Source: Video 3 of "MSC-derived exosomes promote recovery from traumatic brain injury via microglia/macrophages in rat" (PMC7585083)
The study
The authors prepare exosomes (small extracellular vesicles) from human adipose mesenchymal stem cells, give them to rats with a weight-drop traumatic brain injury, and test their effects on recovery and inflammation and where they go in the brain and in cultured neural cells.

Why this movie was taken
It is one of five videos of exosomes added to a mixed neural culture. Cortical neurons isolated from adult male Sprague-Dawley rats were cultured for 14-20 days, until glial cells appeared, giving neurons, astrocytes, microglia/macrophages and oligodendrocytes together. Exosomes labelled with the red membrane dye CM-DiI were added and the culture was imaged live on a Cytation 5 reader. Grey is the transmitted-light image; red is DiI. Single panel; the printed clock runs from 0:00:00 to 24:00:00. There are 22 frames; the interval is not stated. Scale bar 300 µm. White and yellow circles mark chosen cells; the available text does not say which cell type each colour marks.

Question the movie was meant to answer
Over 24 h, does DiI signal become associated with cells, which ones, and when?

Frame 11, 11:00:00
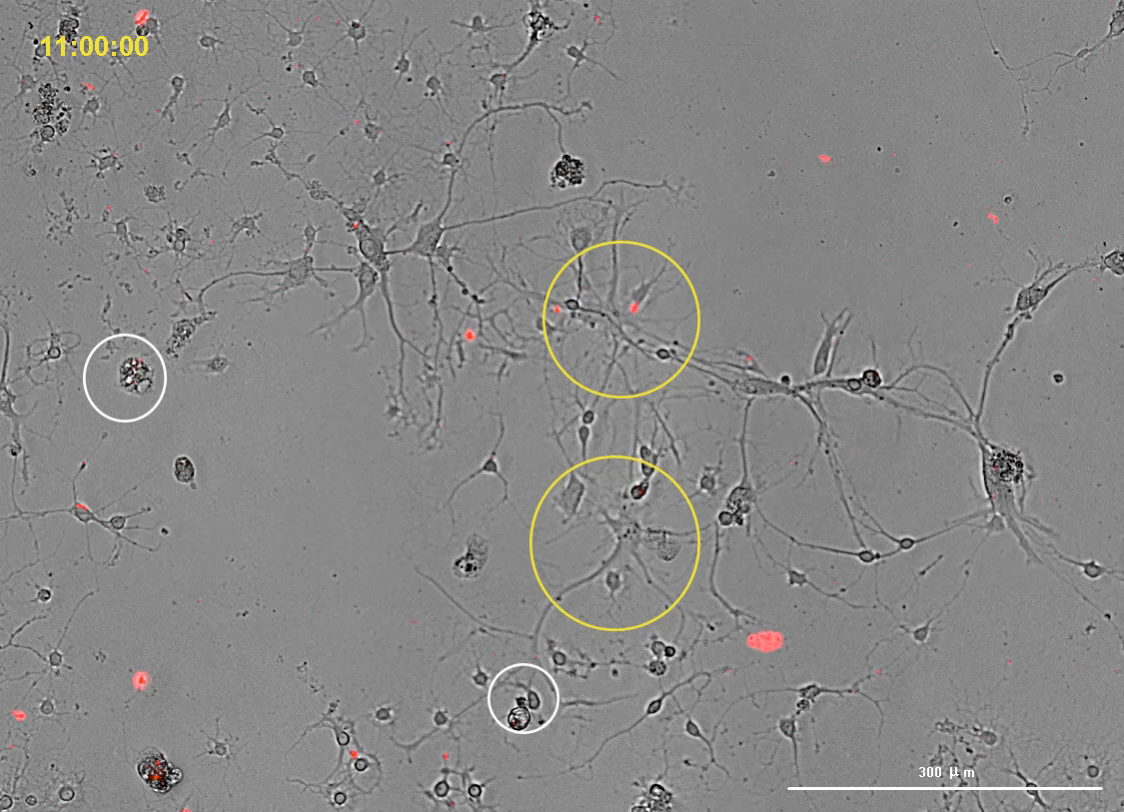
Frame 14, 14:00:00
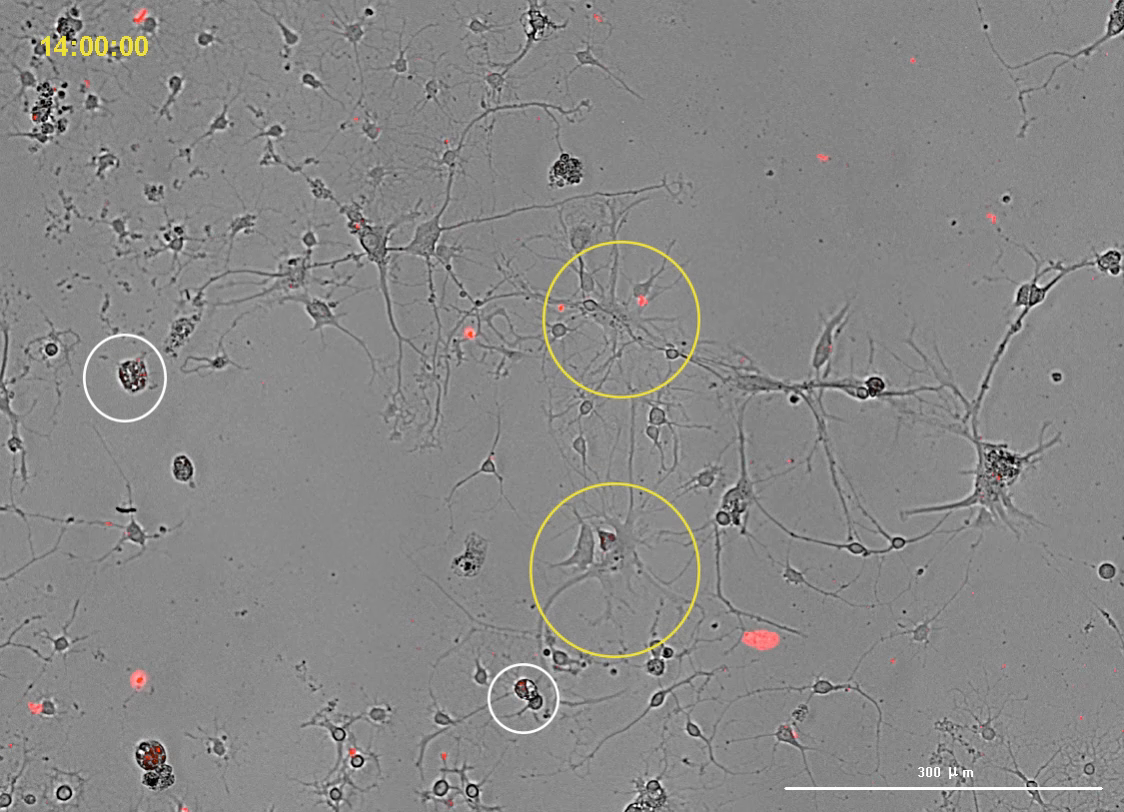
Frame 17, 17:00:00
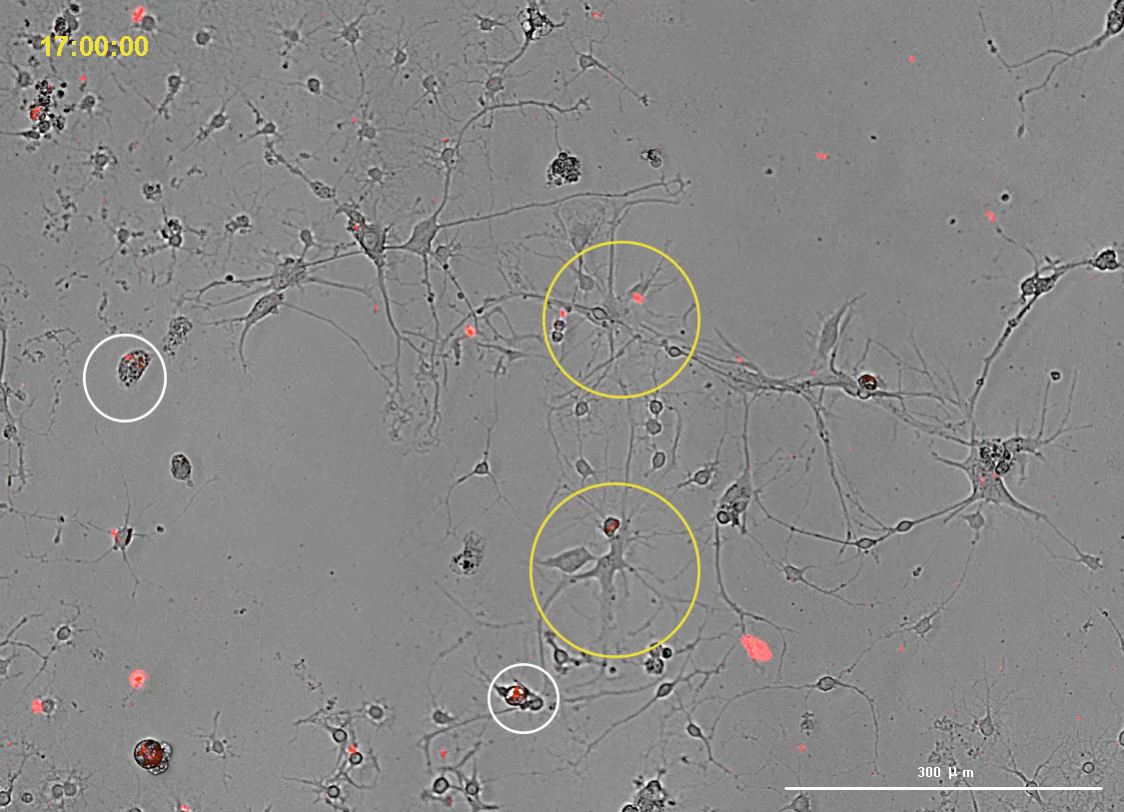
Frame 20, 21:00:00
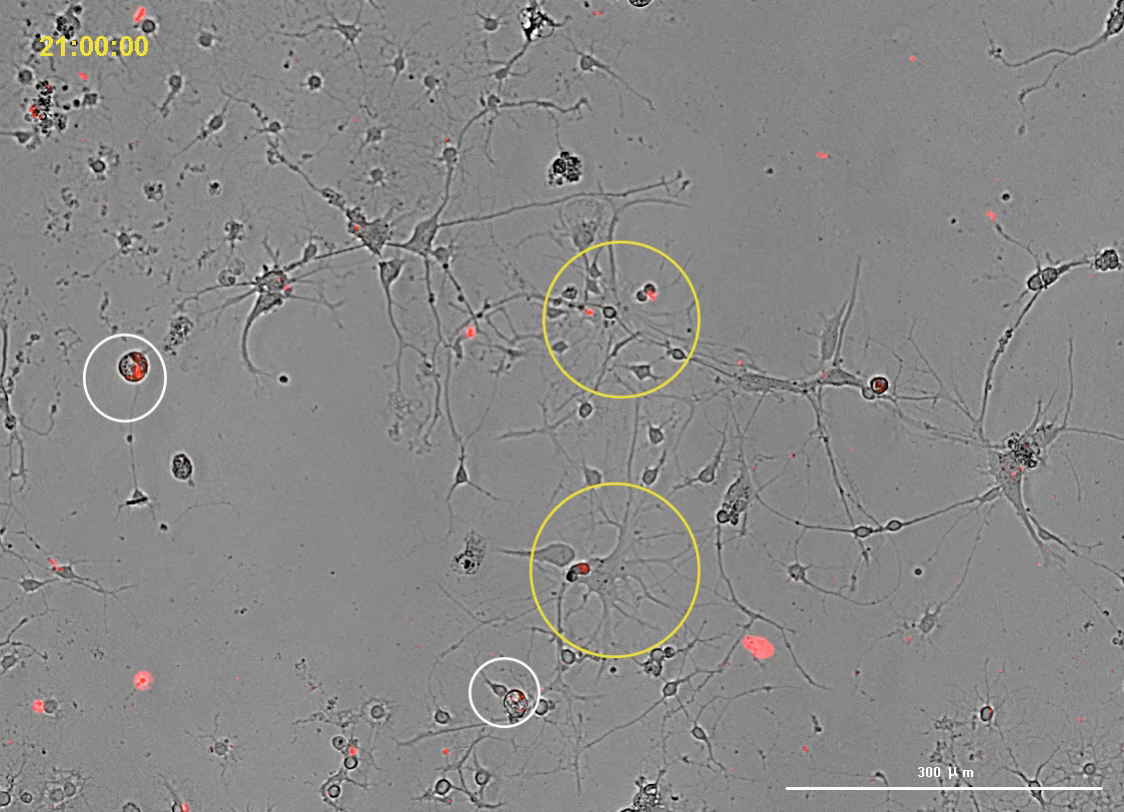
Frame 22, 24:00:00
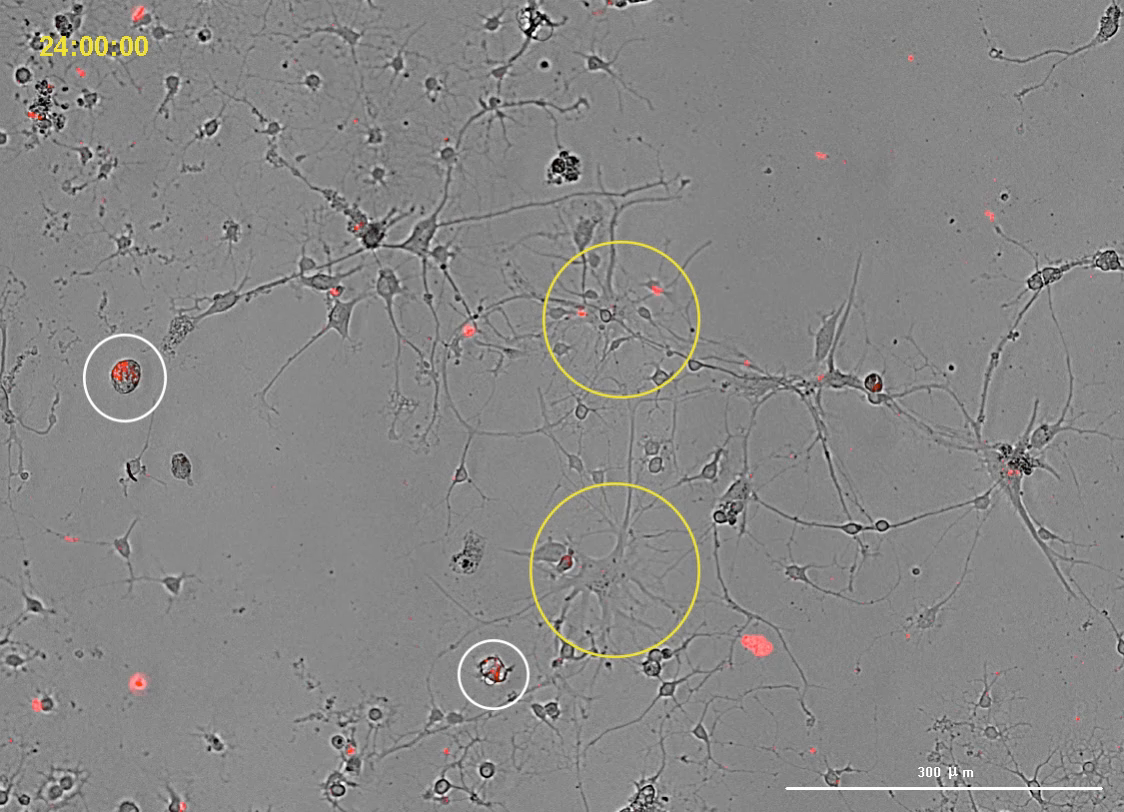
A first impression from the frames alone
DiI appears at a distal process tip, reaches the soma in about 3 h and then moves with the cell. Seen: a patch at the process tip at 17 h is closer at 18 h and label is at the cell body by 20 h (some 85 µm in my notes); specks then follow the cluster as it rearranges by 24 h. Inference: this is at least 0.8 µm/min on average and ends in retention at the soma, unlike the upper-circle patch, which stalls outside. It may be endosomal retrograde transport in a neuron rather than surface flow.

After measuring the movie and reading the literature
No tip-to-soma journey; soma was labelled earlier
In the one cell cluster examined, red exosome dye is seen at the cell body by about 10 hours and moves with it, but the red patches near its processes from 16 to 21 hours are fixed or one-frame specks that cannot be followed to the cell body.

What cannot be tested comes first: frames 1-2 h apart, no markers and no optical sections mean this movie cannot show whether a tip speck and a soma speck are one object, whether dye is inside the cell, or which cell holds it. The case is one cell cluster in one movie.

The finding says that dye lands on a process tip at 17 h, comes closer at 18 h, reaches the cell body by 20 h and then travels with the cell. Only the last part survives.

Specks are visible at the cell body from 10 h, and red is present there in 13 of 13 frames from 10 to 24 h. The total rises from 0-576 units at 3-8 h to 1,716 at 10 h and 4,516 at 16 h, then fluctuates between 3,224 and 6,892 without a lasting step at 20 h. Some red (128-648 units) was also there at 0-2 h and gone by 3 h, so the exact first arrival is uncertain.

None of the candidate patches can be linked to the soma (0 linked). A speck beside the lower-right process is fixed in all 8 frames where it is detected. The bright patch about 85 µm away is in the 18 h frame alone and on a shaft. The patch near a true tip is in the 21 h frame alone, after the claimed arrival. One-frame specks are about one in ten detections, with six at 18 h; flicker around threshold contributes. Drift is about 1 px.

The label does move with this cluster. A first test used a disc that followed the cluster, which is partly circular; a window fixed on the dish still gives r=0.97 and 0.92 for position and 0.72 and 0.73 for steps over 13 frames.

In the other four videos I saw no same-cell transit (0 of 4, by eye, not exhaustive). One clump in Video 2 did move about 42 µm in one step from near a process tip, but it ended on a different, moving cell. Clumps can therefore be carried by cells, which counts mildly against me, but gives no support to endosomal transport.

The paper plots only dye totals per cell type, with neurons nearly flat (Figure 4F; Supplementary Figures 2-3). The nearest work, PMC8275823, already tracks large vesicles along neurites at 2-20 Hz. Nothing new is left. I conclude, at about 90%, that the transit is a false track.

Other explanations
1. Endosomal retrograde transport (about 3%). For: one 18 h patch on a process about 85 µm away. Against: soma labelled from 10 h, no tip precursor at 17 h, no intermediate position, no lasting rise. Inhibitor, Rab7 and neuronal-marker tests not possible here.
2. Clump carried along the surface or dragged by a moving cell (about 5% for this event). For: Video 2 has 1 clump captured by a moving cell; large vesicles move on neurites in PMC8275823. Against: no track in this cluster.
3. Label in a microglia/macrophage or debris-laden cell on the neuron. This concerns identity and is compatible with the best explanation (perhaps 40%). For: a granular ball is attached; the paper finds microglia dominant. Against: many specks lie over the paler body beside it. No marker, untested.
4. Drift or display artefact making the whole soma signal (under 3%). Against: drift about 1 px, fixed-window co-movement. Threshold flicker probably does add to the false track.

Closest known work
Nearest: PMC8275823 (opened by passages): large astrocyte vesicles move on the outside of neurites, retrograde or anterograde, 0.011-0.412 µm/s, filmed at 2-20 Hz. Same: vesicles on neurites. Differs: they have tracks, this movie has none. The claimed 0.8 µm/min (0.013 µm/s) would lie at its low end, so even a true event would not be new in kind.
PMC5815204 (opened by passages): exosomes enter the neuronal endosomal pathway and spread to interconnected neurons. Differs: microfluidic chambers.
PMC10313565 (opened by passages): DiI vesicles taken up more by microglia than astrocytes, sorted to endo-lysosomes. Differs: confocal with markers.
What is left as new: nothing.

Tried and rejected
Moving precursor sought at thresholds 10 and 18: none. Three readings of the 'tip patch': lower-right specks (the main one fixed; its neighbour near (1059,512) seen at 16-17 h only), upper-left shaft patch (1 frame), large oval clump by another cell's process (turns and shifts about 15-20 px, stays). Drift rejected. Moving-window correlation was partly circular, so repeated with a fixed window. Random-disc ranks were not decisive. My first statement that no clump in the other movies goes from a tip to a soma was too wide: Video 2 has one, carried to a different cell.

